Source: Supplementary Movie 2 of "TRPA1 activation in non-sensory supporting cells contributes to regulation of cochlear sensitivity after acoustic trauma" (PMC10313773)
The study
The authors apply chemicals that activate the ion channel TRPA1 to the mouse hearing organ (organ of Corti), record calcium, cell shape and currents, and test hearing after noise in mice with and without TRPA1.

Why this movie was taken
It is part of the work on how different cell types of the epithelium behave when 4-HNE, a lipid peroxidation product that activates TRPA1, is puffed on repeatedly. The tissue is a wild-type cochlear explant, postnatal day 1, an age with few spontaneous calcium waves. Three consecutive puffs of 400 µM 4-HNE are shown left to right, in panels that start one after another; white arrows mark the position, direction and duration of each puff. Colour is the fura-2 ratio (340/380 nm) divided by its baseline, a measure of calcium inside cells; blue is the low end, near 1. Labels, top to bottom: KoC, Kolliker's organ cells; IHC, inner hair cells; PC, pillar cells; OHC, outer hair cells; HeC, Hensen's cells. Frame interval and spatial scale are not known.

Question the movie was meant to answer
Where in the epithelium does calcium change with each puff, when, and do the three puffs differ?

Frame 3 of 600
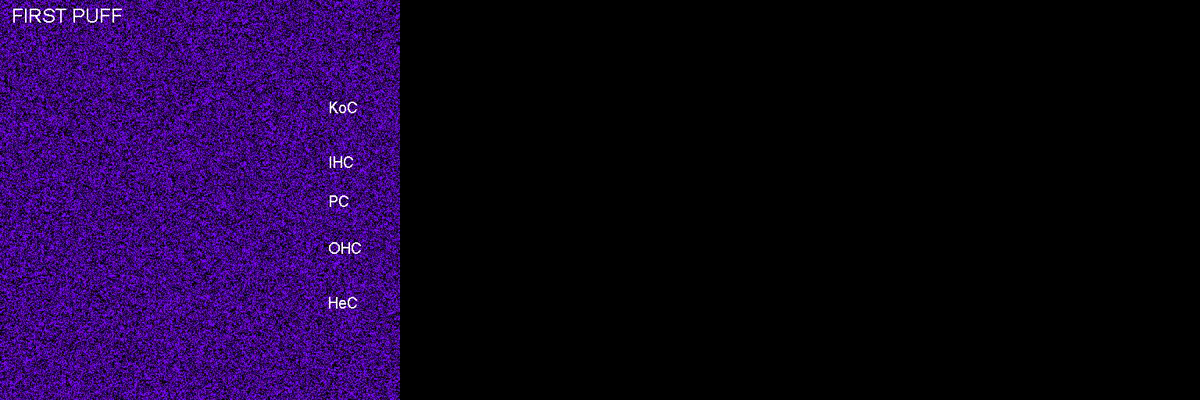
The newborn hearing epithelium is at rest: before any puff arrow appears, the fura-2 ratio is near baseline from Kölliker's organ to Hensen's cells, with no focal rise or travelling wave. Because the ratio is divided by its own baseline, this evenness shows that calcium is steady, not that every cell type holds the same amount. Cell outlines cannot be made out, so regions have to be assigned from the labels.

Inner hair cells will become the main sound sensors and outer hair cells the amplifiers, with pillar cells between them. Kölliker's organ is a transient epithelium on the inner side, and Hensen's cells lie beyond the outer hair cells. In other work on the immature cochlea, supporting cells release ATP, which acts on purinergic receptors to free stored calcium; together with gap junctions, this spreads waves and excites nearby inner hair cells before hearing begins. The quiet field fits an age when such waves are rare, so a response to a puff should stand out.

4-HNE, formed when oxidative stress damages membrane lipids, activates TRPA1 by modifying its cysteines, letting in calcium and other cations. The puffs test which cells respond first, whether the signal spreads beyond them, and whether repeated exposure sensitises or exhausts it. The second and third trials have not begun.

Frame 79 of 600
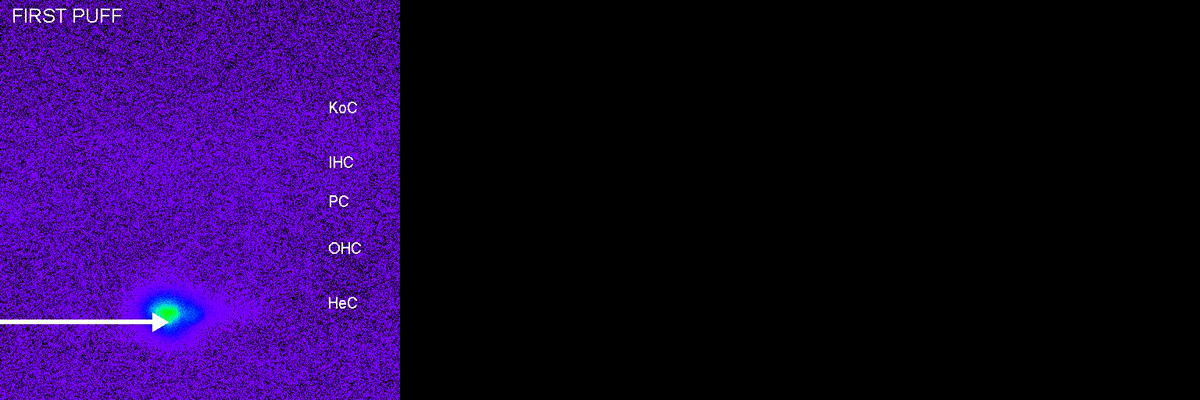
The first puff of 4-HNE has raised calcium in a small group of cells in the Hensen's cell region, right at the arrow tip, while the outer hair cells, inner hair cells and Kölliker's organ stay close to baseline. The cells do not respond at once: the puff starts at frame 21, the ratio at the tip is barely raised at frame 41, clear by 54, then climbs steeply through 66 to 79.

A lag followed by acceleration fits 4-HNE gradually modifying TRPA1 cysteines, with entering calcium probably potentiating the channels further and perhaps triggering store release. A purely mechanical response to the jet should start with the puff, so the delay argues against it, though slow drug delivery could also contribute.

The rise extends weakly along the Hensen's row, downstream of the puff. This could be drifting 4-HNE or early cell-to-cell signalling; out-of-focus light may exaggerate its width. No wave has crossed toward the hair cells, but the pillar-cell row is not silent. A faint spot at its upstream edge appears at about frame 20, and another farther downstream flashes weakly at 53–63. Both are far weaker than the Hensen's response and the first starts too close to puff onset to assign, so they may be spontaneous activity of single supporting cells rather than an effect of 4-HNE.

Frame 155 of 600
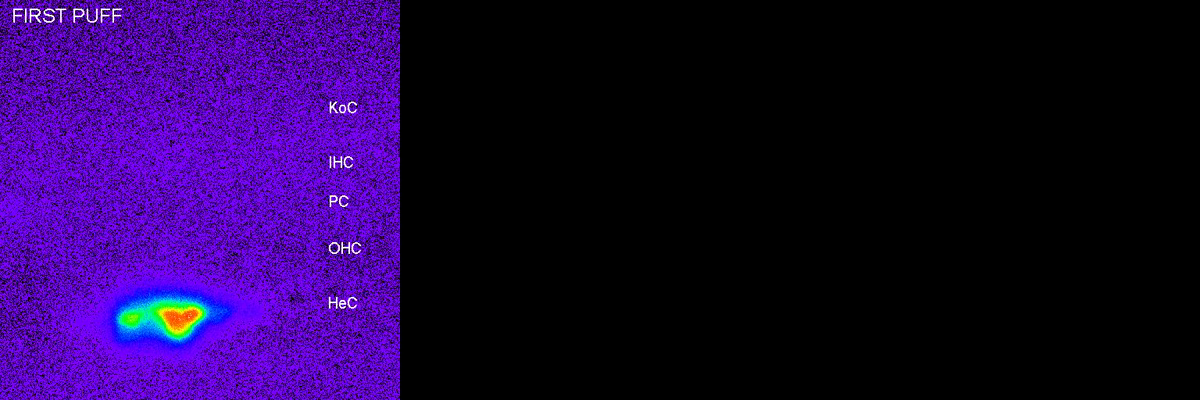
The Hensen's cell region keeps calcium high after 4-HNE delivery stops, and more of it joins in. The puff ends at frame 100, yet the ratio climbs until about frame 130 and then holds through 155 with no decay. Persistent covalent modification of TRPA1 would explain this, although lingering 4-HNE, store release or slow calcium clearance could contribute, and fura-2 nearing saturation could flatten the peak.

The response grows by adding discrete foci, probably individual cells or small clusters. A neighbour just downstream of the arrow tip rises by frame 92 and soon matches or exceeds the first; another, on the pipette side, appears around 104–117 and strengthens more slowly. Drift downstream cannot alone explain that late focus: it may be a less sensitive cell along the jet's path, or one recruited by its neighbours through ATP or gap junctions.

No travelling wave forms, and the outer hair cells, inner hair cells and Kölliker's organ show no sustained rise. The pillar-cell row does show weak, spot-like calcium signals: one focus inward of the active Hensen's patch comes and goes at about 108–133, strongest near 120, and the focus at the upstream edge persists through 155. They appear in place with no raised path from the Hensen's cells, so they could be spontaneous or answer ATP diffusing from the active patch.

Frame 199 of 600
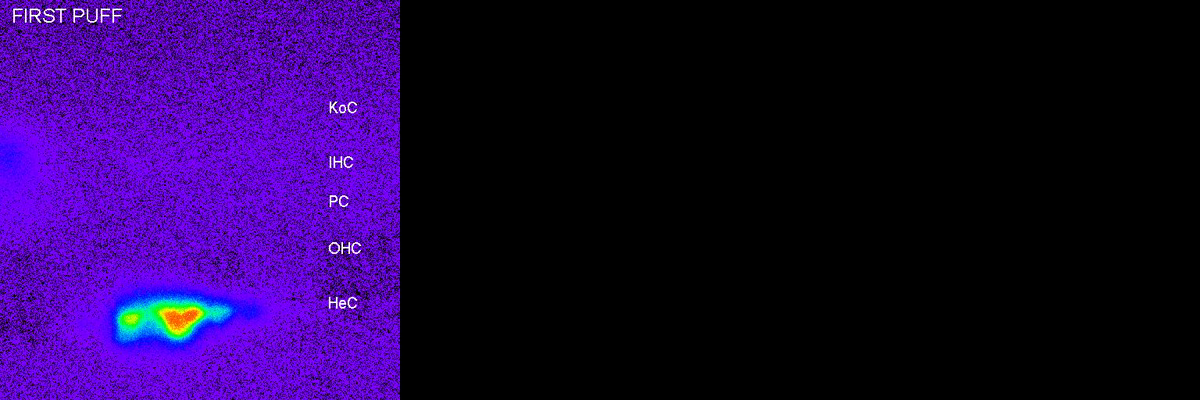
A second, separate calcium rise begins on the inner side of the epithelium, well after 4-HNE delivery ended. Cells at the edge of the field, level with the inner hair cells and neighbouring Kölliker's organ, are at baseline at frame 184, begin to rise at about 189 and level off by 196–199, with a weaker skirt toward the pillar cells. The assignment is tentative because the labels sit at the opposite edge.

No elevated path links this site to the Hensen's cells across the outer hair cell row, so it is probably not a simple wave spreading from them. It starts just inward of the pillar-row focus that had been weakly active at this edge and was fading by about 184, so a pillar cell may have passed the signal on, but one such sequence could be chance. It may be the margin of a supporting-cell event centred outside the view, driven by ATP release. That event could be spontaneous, or a delayed effect of 4-HNE; one trial cannot separate these.

The Hensen's cells still hold their plateau, and further cells downstream join gradually from about frame 177, so recruitment continues without the puff.

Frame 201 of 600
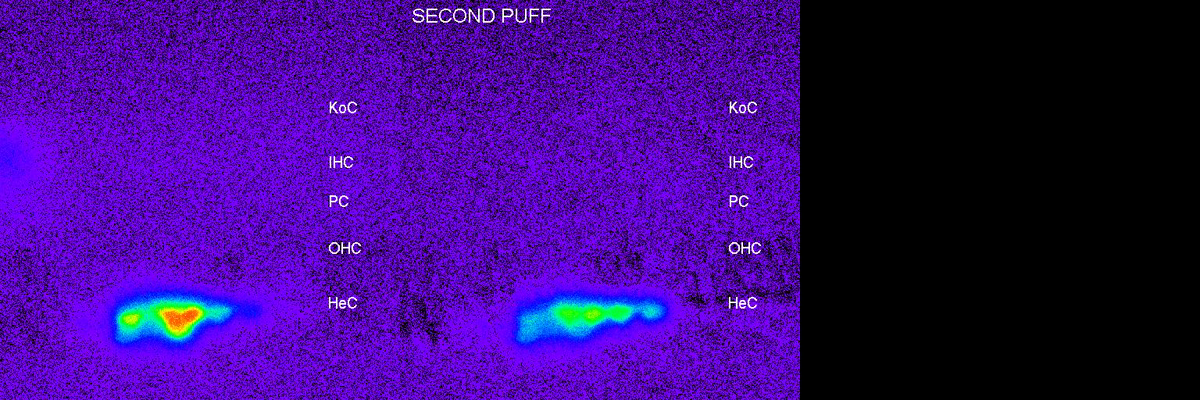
The Hensen's cell region enters the second trial with calcium still raised, so the first exposure left a lasting change. No second arrow has appeared, yet the ratio is already well above baseline in the same patch. The ratio must therefore be referenced to an earlier resting level, probably the one before puff one. The gap between trials is not shown, so this is not a sudden jump.

Activity has been redistributed during that gap. The strongest cells of the first trial have partly recovered, while a row of discrete foci downstream now carries signal where there was only a weak tail. Cells thus recover and join on different schedules, as expected if covalently modified TRPA1 keeps leaking calcium while neighbours are recruited by ATP, gap junctions or residual 4-HNE. Partial recovery also shows that calcium is being cleared, or the channels are desensitising.

The inner-side rise is gone, so that event was transient, unlike the Hensen's response. The second puff will act on primed or partly desensitised cells, not a rested epithelium.

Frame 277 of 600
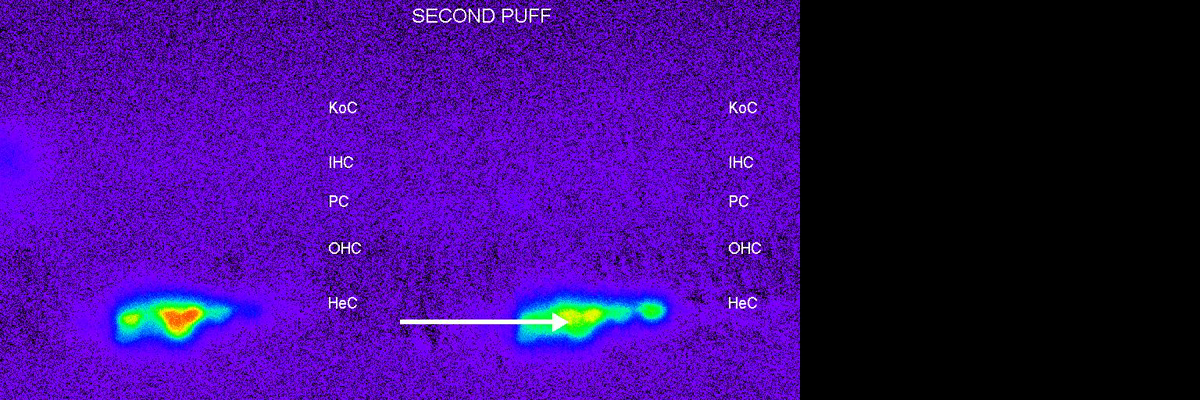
The second puff of 4-HNE raises calcium further in the Hensen's cells that were already active, but slowly and from an elevated start. The puff starts at frame 221, yet the ratio near the tip has hardly moved at 239. It edges up through 252–264 and is clearly higher at 277, when the partly recovered cells on the pipette side also rise again. Prior exposure has therefore not removed the lag, as expected if fresh 4-HNE must still reach and modify more TRPA1, although slow delivery remains possible.

The cells can still respond, so desensitisation is incomplete. The ratio remains below the first trial's peak, so dye saturation cannot explain the modest rise; fewer available channels, a smaller calcium gradient or depleted stores could.

The farthest downstream focus strengthens gradually in place, probably late recruitment continuing or drifting 4-HNE. Outer hair cells, inner hair cells and Kölliker's organ show no local rise, so the strong response remains confined to the Hensen's region. The pillar-cell row again carries weak foci. The clearest, inward of the patch's pipette-side end, begins close to puff onset, strengthens to about 239, eases, and is rising again by 277. It turns on before the Hensen's cells visibly respond, so it cannot be a consequence of their new rise; ATP from the earlier response or spontaneous activity are the likelier sources.

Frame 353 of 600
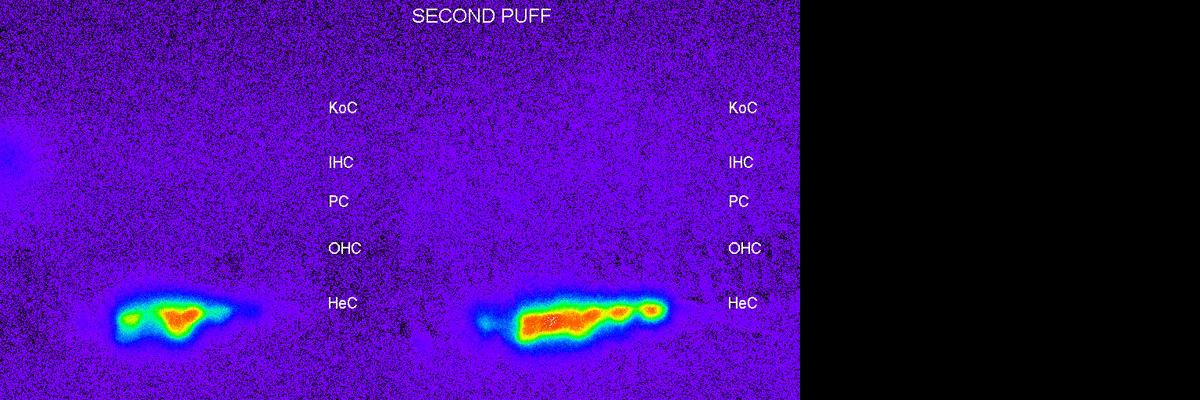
The Hensen's cells turn the second puff into a larger response than the first, which fits priming, or simple accumulation of exposure, better than desensitisation. The arrow is still on at frame 290 and off after 300, yet calcium keeps climbing. By 328–353 the pipette-side cells, the tip cells and the downstream foci have merged into one strip near the top of the scale, with nearly twice the raised area seen at frame 155, though dye saturation could hide further differences. The weak early rise was therefore slow, not capped, which weakens my suggestion of fewer available channels or depleted stores. Modified TRPA1 accumulating over two exposures fits better, with calcium starting from an elevated level.

A separate group of Hensen's-region cells upstream of the patch, faint at 302–315, strengthens through 353. Spread against the jet after delivery ends suggests ATP or gap-junction signalling from active neighbours, though these cells may simply respond late to 4-HNE along its path.

The inner side responds only with brief, weak spots. The pillar-row focus flares again at about 266–287 and then fades slowly, and a small focus on the inner side of Kölliker's organ appears at about 331–343, after the puff, and dies without spreading. A very slight lift of Kölliker's organ and the hair-cell rows is matched beyond the Hensen's cells, so it is probably a field-wide baseline drift rather than calcium signalling.

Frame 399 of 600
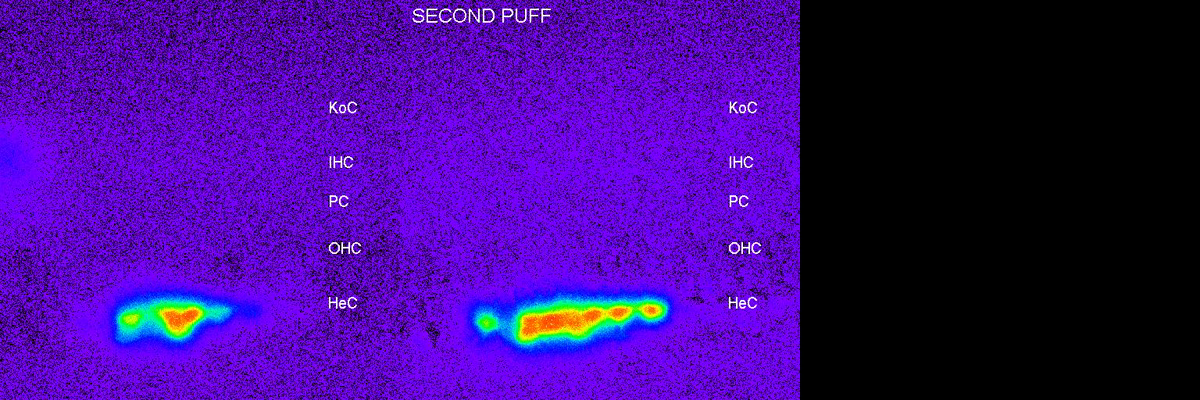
The Hensen's cells sustain the second response long after 4-HNE delivery ended, as they did after the first puff, but across more of the row. From frame 353 to 399 the main strip stays near the top of the scale. Its strongest cells near the arrow tip perhaps ease slightly, while the downstream foci hold or edge upward. Calcium entry or release must still roughly balance clearance, as persistent TRPA1 modification would allow, though near saturation the dye could hide a slow change.

Recruitment continues at the upstream group, which climbs steadily in place from weak to intermediate. A dimmer gap still separates it from the strip, so calcium is not simply filling in cell by cell. Released ATP could skip a poorly responsive cell, or this group may respond late to its own 4-HNE exposure.

Kölliker's organ through the outer hair cells is quiet: the pillar-row foci fade into the background by about 375 and no new focus or wave appears. High calcium in the Hensen's cells is therefore not enough, by itself, to keep the inner side active.

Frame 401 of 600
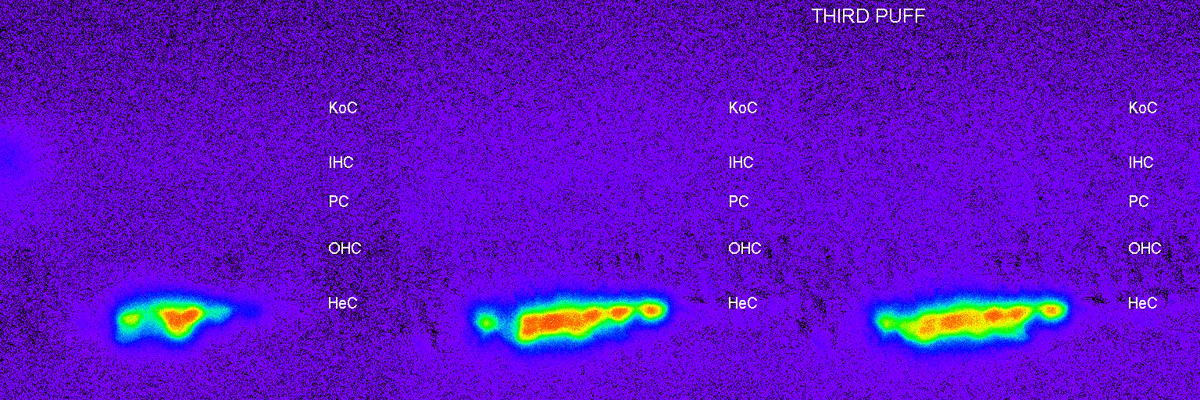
The Hensen's cells enter the third trial with calcium almost as high as they left the second, before any third arrow appears. After the first puff, the strongest cells recovered clearly between trials; now the cells around the former arrow tip have eased only slightly and the downstream foci stay near the top of the scale. The unshown gaps may differ in length, but this fits a growing pool of covalently modified TRPA1 or increasingly strained calcium clearance. It could also be early calcium overload, which the ratio alone cannot show.

Recruitment continued during the gap. The dim stretch before the upstream group now carries intermediate signal, joining it to the strip, and the outer flank broadens downstream. The bridging cells were therefore late rather than unresponsive, which weakens my idea that ATP skipped a poorly responsive cell.

Kölliker's organ through the outer hair cells starts near baseline. Little headroom remains in the Hensen's cells, so a small third rise would not prove desensitisation.

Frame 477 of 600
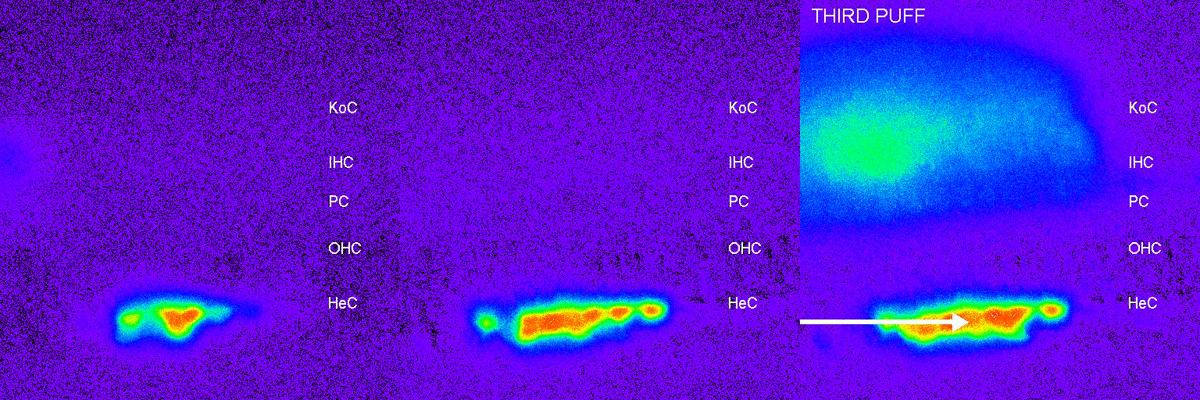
Soon after the third puff of 4-HNE begins at frame 431, a large calcium wave ignites in the inner epithelium. It starts at about 440 as one small spot at the level of the inner hair cells, upstream in the field, and spreads in all directions until by 452 it covers Kölliker's organ to the pillar cells, strongest at inner hair cell level. Its front advances along the epithelium but slows steadily, nearly stalling after 464, while calcium behind it falls markedly by 477. Individual cells are too blurred to say whether the inner hair cells take part.

Ahead of the front, a thin, weak stripe between the inner hair cells and pillar cells reaches the far edge of the field by about 448–450. It resembles the fast, low-amplitude stripe that a strong wave sets off along supporting cells next to the inner hair cells in neonatal rat and mouse explants, where ATP-triggered depolarisation, T-type calcium channels and gap junctions carry it (PMC13402436).

The wave's rapid rise and fall suggests ATP release, store release through purinergic receptors and gap junctions rather than persistent TRPA1 entry. A pillar-cell focus close to the ignition site was weakly active from about 410, before the puff. It could relay ATP signals from the Hensen's cells, but the outer hair cell band between shows only a slight lift that light from the wave can explain. Direct action of 4-HNE or a spontaneous wave remain possible. The Hensen's cells climb only modestly, mainly near the tip and downstream.

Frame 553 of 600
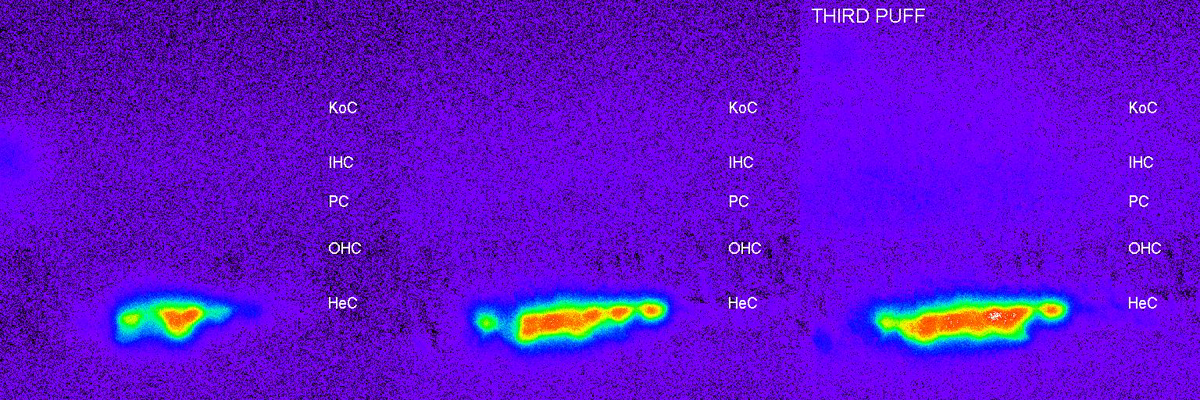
Kölliker's organ and its inner neighbours clear the calcium wave while 4-HNE is still being delivered. The wave has collapsed to a weak remnant by frame 490 and is almost gone by 502, yet the puff lasts until 530. It fades mostly in place, latest around the spot where it ignited, and no second wave follows. This weakens direct, sustained TRPA1 entry as its cause and fits a regenerative burst of ATP and store release, ended by ATP breakdown, receptor desensitisation and calcium pumping. What triggered it is still unsettled. Clearance is uneven: a faint band lingers in the pillar-cell row to 553, including the focus that was active before the wave, and a small separate spot on the innermost side of Kölliker's organ stays weakly raised from about 495 to the end of the interval.

The Hensen's cells do the opposite: calcium near the arrow tip edges up until a few spots reach the display ceiling by about 502, then holds after the puff ends. The upstream border also creeps toward the pipette, and a separate weak focus farther that way becomes clearer. Two kinds of response thus coexist, transient and propagating on the inner side, local and persistent in the Hensen's region, with the outer hair cells near baseline between them.

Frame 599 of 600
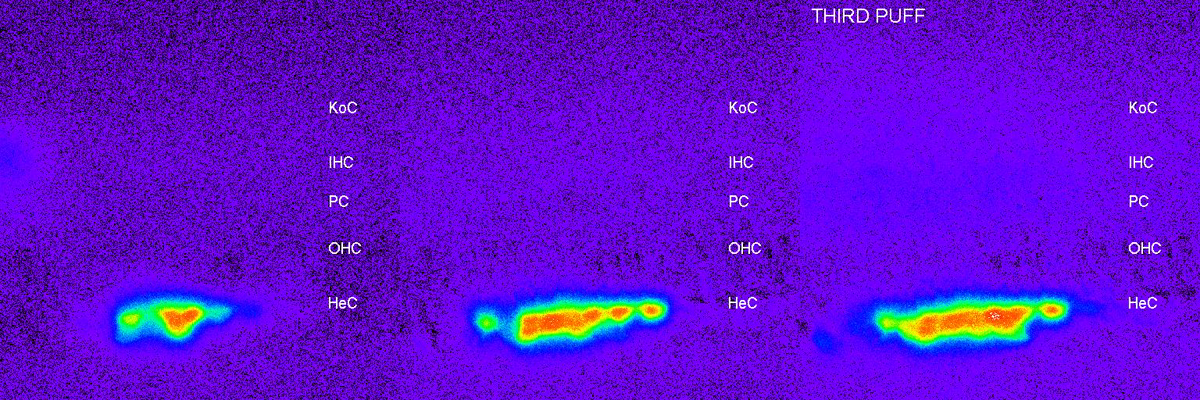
The Hensen's cells end the movie still holding high calcium, with 4-HNE gone since frame 530. Cells near the former arrow tip stay at or just below the display ceiling, with no clear decay, while recruitment creeps on at both ends: the weak focus toward the pipette strengthens slightly and a faint tail extends downstream. Continued gain at the margins without the puff fits persistently modified TRPA1 plus slow signalling from active neighbours, though residual 4-HNE and dye saturation remain possible contributors.

The inner epithelium launches no second wave, but it does not return fully to its level before the wave. The faint band in the pillar-cell row hardly declines by 599; mainly its brighter spots fade, and the spot on the innermost side of Kölliker's organ weakens. Slow clearance or a small continuing leak would both leave such a remainder.

Across the three puffs, the Hensen's response starts locally, lasts, and recruits more of the row, most strongly between the first and second. Weak pillar-row foci occur in every trial, while the large inner wave appears only in the third, so whether 4-HNE caused it needs repeats, and TRPA1's role needs knockout tissue. The third puff is also longer by about a quarter; that cannot explain a wave that began about ten frames into it, but it makes the last Hensen's response harder to compare.

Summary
The newborn organ of Corti answers 4-HNE, an activator of TRPA1, in two main ways. Hensen's-region cells at the jet rise after a lag (puff on at 21, clear by 54), climb until about 130, after the puff has ended at 100, and hold through 199. They partly recover before the second trial (201). The second puff (221–300) then drives a slow but larger rise, and a longer strip of the row nears the top of the scale by 328–353. The third trial starts high (401) and adds little, with a few spots at the display ceiling by about 502 and no clear decay by 599. Persistent covalent modification of TRPA1 could explain this, with ATP or gap junctions recruiting neighbours.

The inner side behaves differently. The pillar-cell row shows weak, local, mostly transient foci in every trial (for example 53–63, 108–133, 217–287 and from about 410). A rise at the inner edge appears at 189–199. During the third puff (431–530) a wave ignites at 440 as a spot at inner hair cell level, fills Kölliker's organ to the pillar cells by 452, sends a thin stripe ahead of itself and is almost gone by 502, as expected for regenerative ATP and store release. Outer hair cells stay near baseline.

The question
The movie answers this partly. Where and when are clear for the Hensen's region, where calcium rises after each puff, with a clear lag in the first two, and outlasts it. The puffs do differ: the second leaves nearly twice the raised area of the first (155 against 353), while the third starts elevated and gains modestly (401 against 599). Only the third is accompanied by a large inner wave (440–502). The third puff is also longer, 100 frames against 80, although the wave begins in its first ten frames.

The authors' legend describes the signal as spreading from Hensen's cells toward Kölliker's organ. The order of events allows that, but no continuous calcium path is visible across the outer hair cells, and the wave occurred once, so its cause is unresolved here. Saturation may hide the true third response, inner hair cell participation cannot be resolved, and without knockout tissue or a vehicle puff the movie cannot show TRPA1 dependence.

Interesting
Pillar-row foci lie between the two responding regions, and both inner events begin close to one (near 184–189 and at 440). They could relay ATP from Hensen's cells inward. I have low to moderate confidence: one focus turns on near puff onset and another before the third puff, so they may be spontaneous. Longer recordings before any puff, an ATP sensor, apyrase and P2 blockers would test this.

The stripe ahead of the third-puff wave reaches the far edge by 448–450, long before the slower front comes to rest. It resembles a fast wave along supporting cells beside the inner hair cells that depends on T-type channels, Ano1 and connexin 26 (PMC13402436). That mechanism is a guess here; blocking T-type channels would test it. Large waves in explants may also reflect damage (PMC11695946), so the wave could be a response to toxic exposure.

Hensen's-region cells join late on both sides of the jet, including upstream (302–401) and after delivery ends. Neighbours may recruit them, or they may respond slowly to their own exposure. Gap-junction blockers and a tracer dye in the puff would help separate these.

Hensen's cells recover visibly after the first puff (199 to 201) but much less after the second (399 to 401). Modified channels may accumulate, or clearance may falter into calcium overload. I am moderately confident in the difference, though the gaps may be unequal. Fixed intervals, a low-affinity dye, TRPA1 blocker washed in during the plateau and a viability dye would help.

